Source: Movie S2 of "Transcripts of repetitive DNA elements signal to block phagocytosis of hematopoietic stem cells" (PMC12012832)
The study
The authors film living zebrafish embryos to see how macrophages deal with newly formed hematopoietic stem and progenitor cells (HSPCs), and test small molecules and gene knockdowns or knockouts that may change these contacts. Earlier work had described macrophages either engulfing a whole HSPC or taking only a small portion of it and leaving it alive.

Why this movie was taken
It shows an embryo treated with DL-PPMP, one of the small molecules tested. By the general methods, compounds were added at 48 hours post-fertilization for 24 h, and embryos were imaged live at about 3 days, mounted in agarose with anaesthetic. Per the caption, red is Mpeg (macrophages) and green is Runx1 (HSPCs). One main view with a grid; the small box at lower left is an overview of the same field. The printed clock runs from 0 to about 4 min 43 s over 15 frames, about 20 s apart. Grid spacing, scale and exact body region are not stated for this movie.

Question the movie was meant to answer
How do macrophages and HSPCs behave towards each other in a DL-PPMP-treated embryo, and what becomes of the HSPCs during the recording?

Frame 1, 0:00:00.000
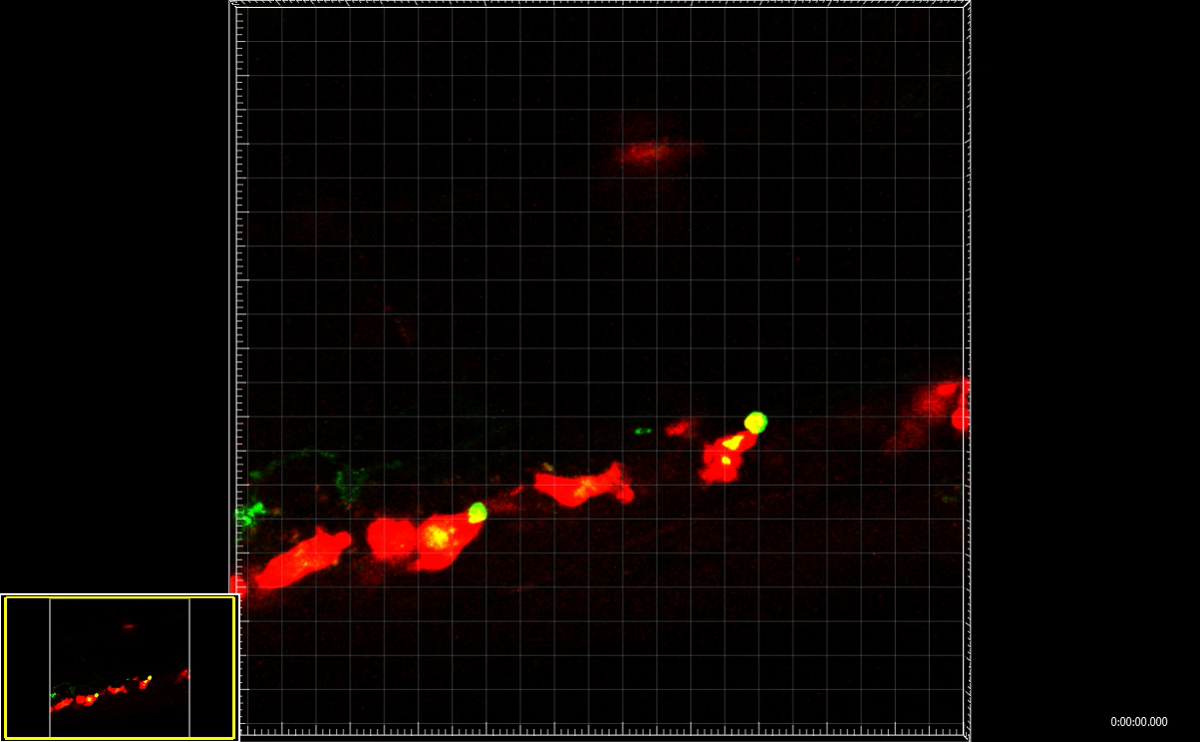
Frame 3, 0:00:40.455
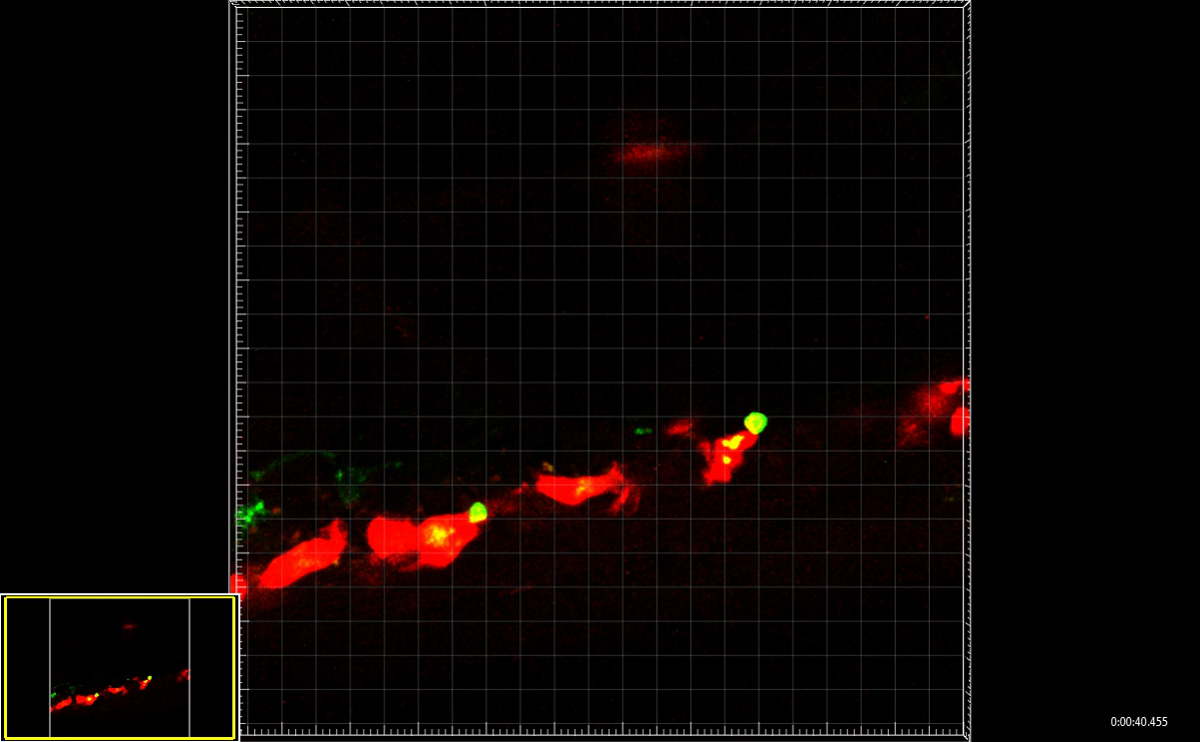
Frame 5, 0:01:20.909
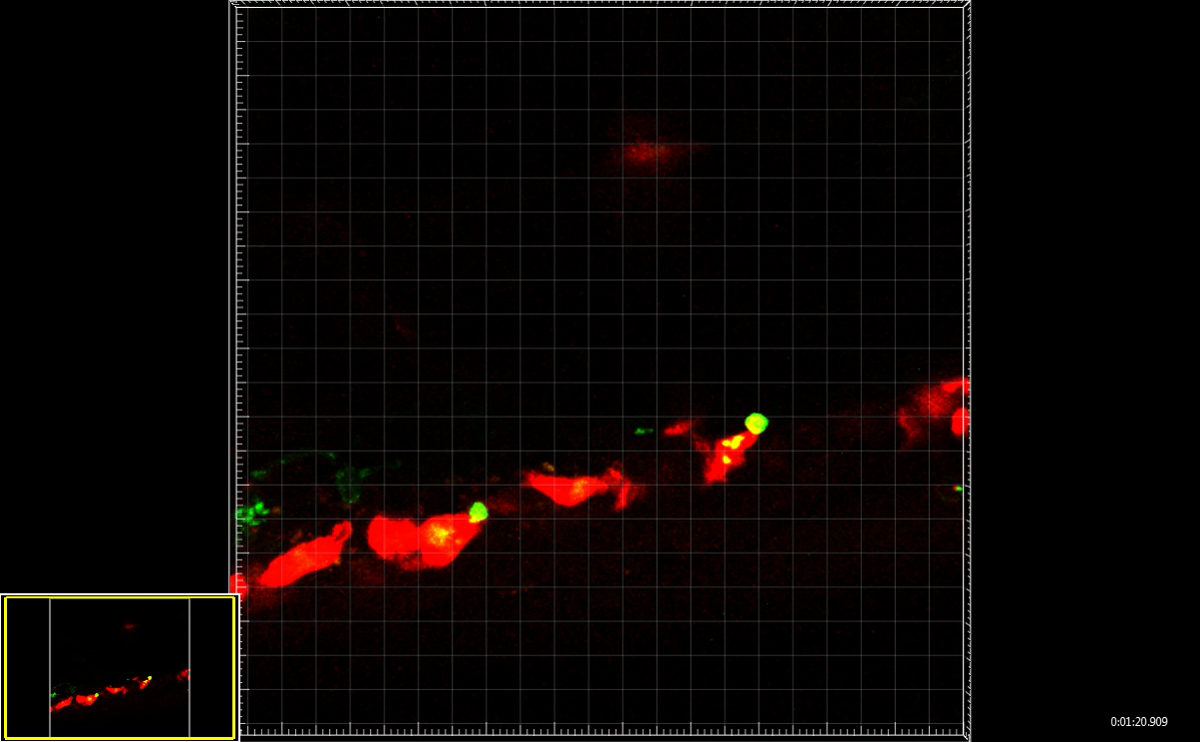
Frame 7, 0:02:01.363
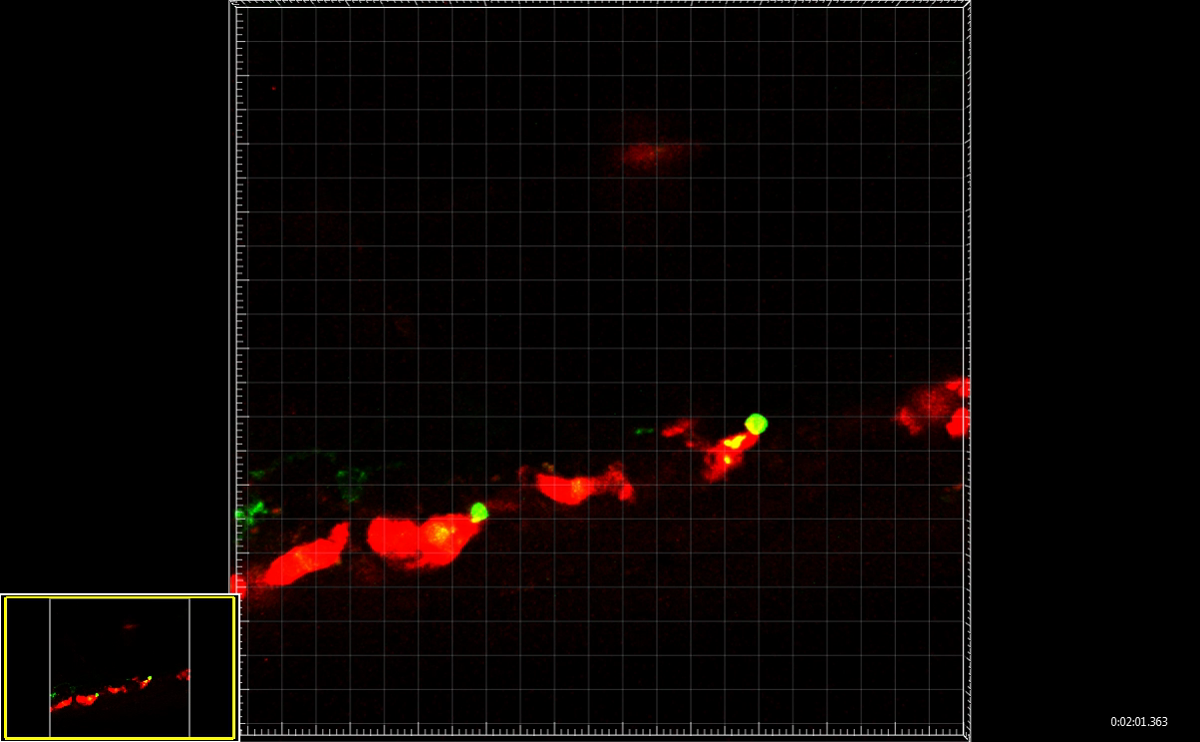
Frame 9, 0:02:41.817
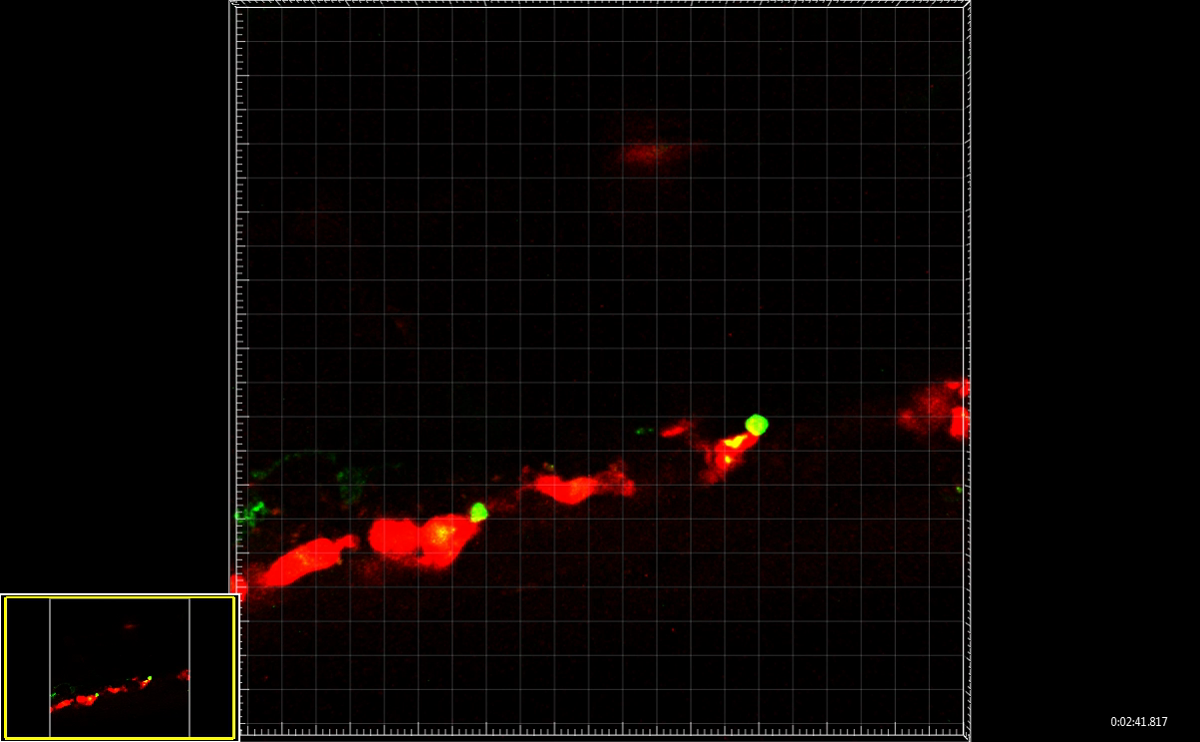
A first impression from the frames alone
Mpeg signal sits in the middle of the round body inside a Runx1-only rim, the reverse of a wrapped cell, and declines while the body stays the same size. Seen: at the start the centre of the body carries both markers and its edge is Runx1-only. Over the movie the body becomes mostly Runx1, without visible shrinkage, movement or break-up. The two inclusions next to it stay strongly double-positive. Established: a macrophage enclosing a cell should give an Mpeg shell outside the Runx1 signal in a mid-plane section. Inference: the central Mpeg could be a macrophage sheet or cup above or below the body that is peeling away, macrophage material passed to the HSPC, weak Mpeg reporter activity in a Runx1 cell, or bleed-through of a bright Runx1 signal. Bleaching could explain the decline, and saturation in the macrophage body could hide the same decline at the inclusions. If real, this could be a cup opening without engulfment, or transfer in the reverse direction.

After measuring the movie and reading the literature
Macrophage colour fades on a touched stem cell
Over about five minutes the macrophage colour over one blood stem cell fades, largely because the dye bleaches and the picture is overexposed; a smaller part may be a thin macrophage edge shifting off the cell, and macrophage material inside the stem cell is not shown.

The decisive tests, depth slices, unsaturated data and single-colour controls, cannot be run on this movie, so the cause remains untested. What follows concerns two Runx1 bodies in one DL-PPMP-treated embryo.

A round Runx1 cell sits at the tip of a macrophage. The first reader saw Mpeg in its middle, a Runx1-only rim and declining Mpeg, and wondered about a cup opening or transfer into the stem cell.

The decline is real in the pixels: red falls in 6 of 6 sectors (E 220 to 106; stalk side 249 to 187). The geometry is different from the description. The centre is dimmer than the surrounding ring average in 15 of 15 frames, but that ring includes the bright macrophage side; against the far side alone the centre is brighter in 9 of 15 frames. The honest description is a gradient, brightest toward the macrophage. The green rim lies on the far side, where green is clipped; a simulation with over-driven green gives the same 2-3 pixel rim.

Much of the fading is ordinary. An unsaturated reference falls to 0.61, although two dimmer regions fall less, to about 0.8. After frame 5, using this reference, bleaching accounts for about two thirds of the loss on the E, NE and W sides and a third at NW. The inclusions look stable because their red is clipped. A residual red disc on both bodies may be bleed-through or weak reporter activity.

Something remains after correction: 5 of 6 inner sectors are below 1, lowest NW at 0.59, and strong red outside the west flank falls to 0.44. The direction is uncertain. The stalk sector starts clipped, inner W resembles the far side, and weak red outside N, NE and NW falls too. The second body is cleaner: its macrophage-facing half falls to 0.62 and its other half to 0.96 as the macrophage edge visibly moves off. A macrophage edge drawing back is a reasonable inference, not a demonstration. Transfer, engulfment and cup opening are not shown.

Other movies do not decide it. S6 has 1 of 90 Runx1 body-frames with a blue core; S3, S7 and S8 have more, but overlap cannot be excluded.

The source paper uses this movie for more grooming and scores classes of contact. The earlier paper already describes macrophages scanning intact stem cells for up to 45 minutes (PMC9524573). The verdict is an over-read display effect with a small, ordinary residue.

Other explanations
1. Bleaching plus saturation alone: about 20%. For: reference 0.61; second body's far half 0.96; E, NE, N, W at 0.80-0.87. Against: 5 of 6 inner sectors remain below 1, NW 0.59, second body's near half 0.62.
2. Bleed-through of clipped Runx1: about 50% as contributor to the residual disc, under 10% for the whole decline. For: similar disc-shaped red remains on 2 of 2 bodies (about 110 and 90), including one whose macrophage moved off; green reference falls to 0.60, near the E, NE and N raw ratios; green-only spots carry red of 12 at green 205. Against: early red outside the green edge at W. No single-colour control; S1 tests the opposite colour direction (one isolated body G 0 at R 180).
3. Weak Mpeg reporter activity in the Runx1 cell: about 10% as contributor; not separable from 2.
4. Transfer from macrophage to HSPC: about 3%. No discrete spot remains and red is graded toward the macrophage; but the core exceeds E/NE in 9 of 15 frames, and without z it cannot be excluded.
5. Cup opening without engulfment: about 8%. Only overlap is seen; untested without z.
6. Focus or shape drift: about 15% as source of the leftover directional loss; body position changes by 2-3 px, z not recorded.
Contributor probabilities overlap and do not sum to one.

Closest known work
Nearest opened: PMC9524573 (passages read), same laboratory, mpeg1:mCherry;runx1+23:EGFP embryos. Same: macrophages contact and scan HSPC surfaces for up to 45 min, with prolonged contact, grooming (HSPC left intact) or dooming, and HSPC material seen in macrophages. Its legend says 'exchange of fluorescent material', while the text describes uptake by macrophages. Left as new: at most a timed, bleach-corrected local loss of overlapping Mpeg at two bodies, which ordinary surface scanning could cover.
PMC12012832 (source, passages read): same contact classes, no such time course found.
Search listings only, not opened: PMC12716991 and PMC11838726 (target tension and trogocytosis); PMC11031382 (macrophage-to-T-cell receptor transfer, discrete patches); PMC13117700 (membrane extension and retraction on microneedles).

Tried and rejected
Grid-contaminated bleaching reference that looked flat, replaced by grid-masked ones. Wrong coordinates for the second body, redone. An ordered sector-by-sector 'peel' was dropped: sectors starting above the clip cross below it later even under uniform bleaching. 'SW holds' dropped as firm evidence for the same reason. A plain 'dark centre' narrowed after comparing the core with E/NE alone (9 of 15 frames brighter). S1 as bleed-through control tests the opposite direction. Blue-core counts in S3, S7 and S8 cannot separate overlap from content. No repeated frames.

